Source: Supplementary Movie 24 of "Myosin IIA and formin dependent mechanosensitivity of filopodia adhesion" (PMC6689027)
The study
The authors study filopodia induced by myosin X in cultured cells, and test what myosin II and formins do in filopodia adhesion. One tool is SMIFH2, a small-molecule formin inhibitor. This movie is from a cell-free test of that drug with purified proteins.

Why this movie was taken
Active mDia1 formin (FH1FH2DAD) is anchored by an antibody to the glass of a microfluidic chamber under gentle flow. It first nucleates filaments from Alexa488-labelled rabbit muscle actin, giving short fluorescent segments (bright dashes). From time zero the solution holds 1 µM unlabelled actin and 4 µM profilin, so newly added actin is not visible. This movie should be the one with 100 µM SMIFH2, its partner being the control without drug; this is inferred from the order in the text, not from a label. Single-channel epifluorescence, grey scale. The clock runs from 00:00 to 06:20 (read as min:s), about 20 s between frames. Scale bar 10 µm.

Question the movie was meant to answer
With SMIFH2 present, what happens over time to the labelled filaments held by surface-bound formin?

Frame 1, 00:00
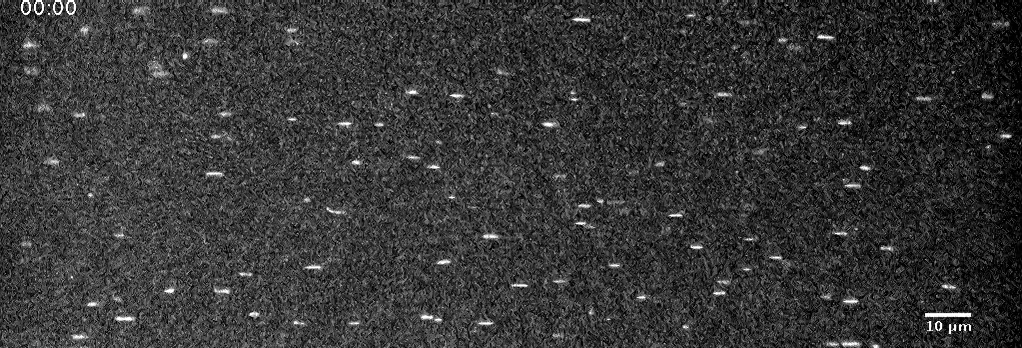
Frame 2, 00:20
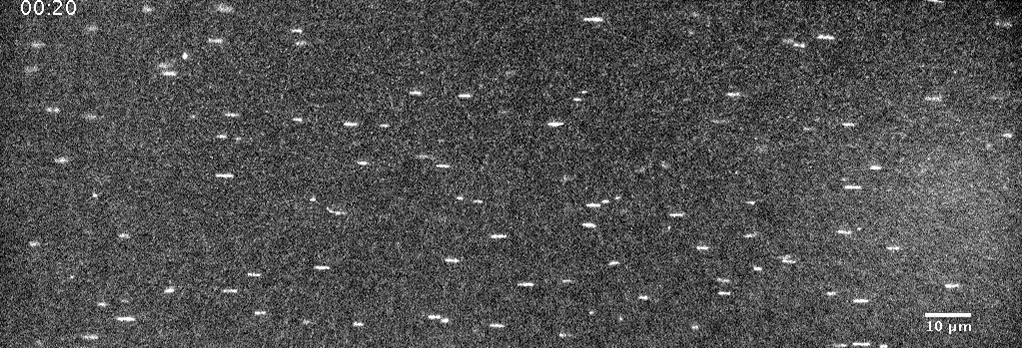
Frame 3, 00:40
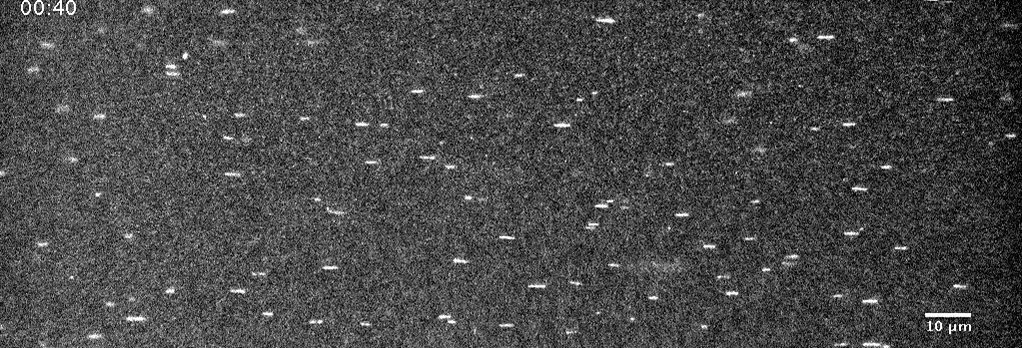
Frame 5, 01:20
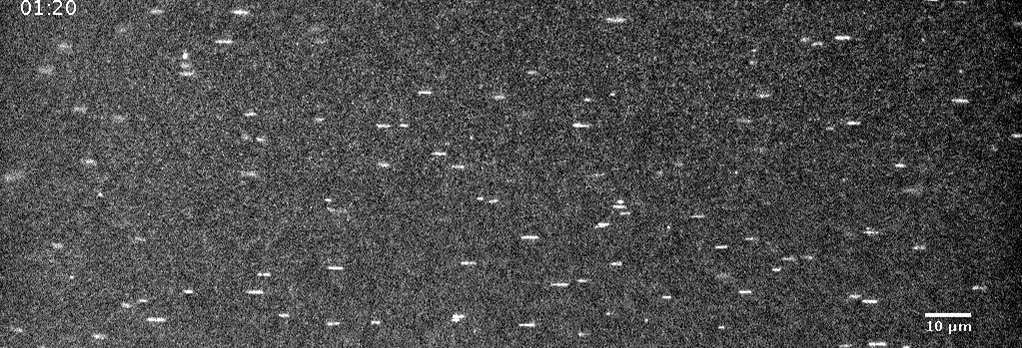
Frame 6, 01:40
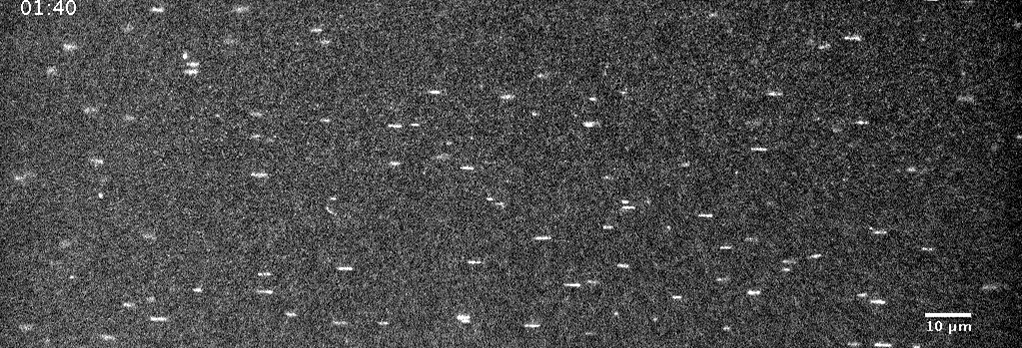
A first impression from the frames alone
A formin-like slow gear: one filament seems to grow continuously for six minutes at about one third of its neighbour's rate. Frames: the dot creeps downstream in small, fairly even steps through nearly the whole movie, about 12 µm in all by eye (roughly 11–12 subunits/s). The neighbour in the same flow covers about 29 µm between 00:20 and 05:20 (roughly 36 subunits/s). The notes recorded the overtaking and put slow movers down to sticking or drag, but such even creep over six minutes looks more like a stable slow state than stick and slip. Established knowledge: at about 1 µM actin, a barbed end growing without FH1-assisted delivery is expected to add very roughly 10 subunits/s. Inference: this dimer may hold and step on the barbed end with FH1 delivery disabled, by the drug, the antibody or damage. If a distinct slow class became commoner with SMIFH2, the drug could have a partial effect that the median hides.

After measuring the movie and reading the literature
Slow actin filament is really stop-and-go
The one filament thought to grow evenly in a slow gear actually runs at about 20 subunits/s, slows to a crawl, runs again and then stops, and equally slow filaments are about as common in the single control movie without the drug.

First, what could not be tested or came out against me: the cause of the halts is unknown. Profilin changes, an FH2-only construct or a dose series cannot be run on these movies, and my first idea, that contact with the neighbour stalled the filament, failed its test.

In this assay mDia1 formin is fixed to the glass, so each unlabelled subunit added pushes the fluorescent tip downstream, and label speed reads out growth if the filament is free in the flow. The first reader saw a dot-like label advance about 12 µm in six minutes and read it as a formin locked in a slow, FH1-independent gear.

The dot, its net displacement (12.3 µm) and the overtaking are real. The evenness is not. This one filament runs at 19.9 subunits/s until 02:20, crawls at 6.2 until 03:40, runs at 20.6, then stands still from 04:40 to the end. A four-phase line fits far better than a straight one. Twelve subunits/s is an average over motion and rest, the refuting outcome the reader named. The reference neighbour covered 22 µm, not 29, and nearly stopped around 02:20-03:00.

That near stop overlaps the dot's crawl while the field advances normally, but the overlap is no better than chance shifts, and filaments near another mover are not slower. The stopped dot still swings sideways and lost distance is not recovered. These speak against simple gluing of the label and leave a true growth arrest or an upstream pin open.

In these two movies I find no separate slow class. Mover rates fit one broad distribution in each, and 6 of 78 movers with drug and 9 of 161 without lie at 4-17 subunits/s (p=0.57). Injected slow dots are recovered 59 of 60 times. The test would miss a class of two or three filaments. The drug movie's median is lower (31.4 against 35.0, p=0.002), as the paper reports for its means (32 against 35). More of its tracks also hold a slow window (15 of 90 against 14 of 174), which I could not test fairly.

The source paper gives mean rates and survival. The nearest paper opened, with the same kind of anchored-mDia1 assay, excludes filaments that stick or appear to stall, so stop-and-go is a known nuisance.

What remains: 2 of 90 movers creep fairly steadily at about 9 and 16 subunits/s, with a similar control filament, and rates persist within filaments in both movies. This hints at lasting differences between formins, not at a drug effect.

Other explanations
1. Stable FH2-only gear with FH1 delivery disabled: about 3% for this dot (two 20 sub/s runs and a full stop speak against). For others about 8%: in favour, 438,142 advances at about 9-10 sub/s and 574,100 at 16 sub/s with about 1 px residual; 438,142 has slow windows too (pause fraction 0.2). One control filament does 15 sub/s steadily (783,103, 8 points). The needed tests (profilin change, FH2-only construct, dose series) cannot be run on these movies.
2. Partial drug effect making a slow class commoner: under 10%. Slow fraction 6/78 against 9/161, p=0.57. Against my reading: the movers' median is lower with drug (31.4 against 35.0, Mann-Whitney p=0.002, KS p=0.02), as the paper's 32 against 35; and more tracks hold a slow window (15/90 against 14/174, untested).
3. Lasting rate differences between filaments: supported as a contributor, cause unknown. Half-to-half rho 0.49 (n=83) and 0.61 (n=150); shorter labels slower, rho 0.29 and 0.29. This keeps part of the first reader's idea (the dot does run below the median) but as a continuum.
4. Formin arrested by torque or a closed state: cannot tell.
5. Flow stop or tracking swap: under 5%.

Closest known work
Nearest: PMC5969902 (opened), same kind of assay (anchored mDia1 FH1FH2DAD, labelled tip, low flow). Its Methods exclude filaments that 'sometimes seemed to stick to the surface or, in the case of experiments with anchored formins, appeared to stall (see Supp. Movies)', and overlapping ends. Same: stalling filaments. Different: no SMIFH2 in passages read, stalls not measured. Left as new: only the trace of one stalling filament in this movie, which is no new biology.
PMC4375888 (opened): barbed ends grow at constant velocity with occasional pauses; notes that earlier pauses were called artefacts. No formin.
PMC5698482 (opened): force-promoted mDia1 growth needs a torsionally free filament; possible cause of arrest, untested here.
PMC9816646, PMC6056239, PMC11773026, PMC9360399: search openings only, not opened.

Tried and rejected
Contact with the neighbour as cause of the crawl: my own first reading; not supported by the shift test or by near-against-isolated slow windows. Two-class mixture (BIC). Slow-fraction difference with drug (p=0.57). Flow stop. Label glued flat (sideways swing). Missed slow dots (injection). Drug-specific arrest after growth: detector found 2 in control (one possibly the duplicated label at 759,145) and 0 in the first 15 drug frames, a cut that misses most of the dot's own stop, so uninformative.

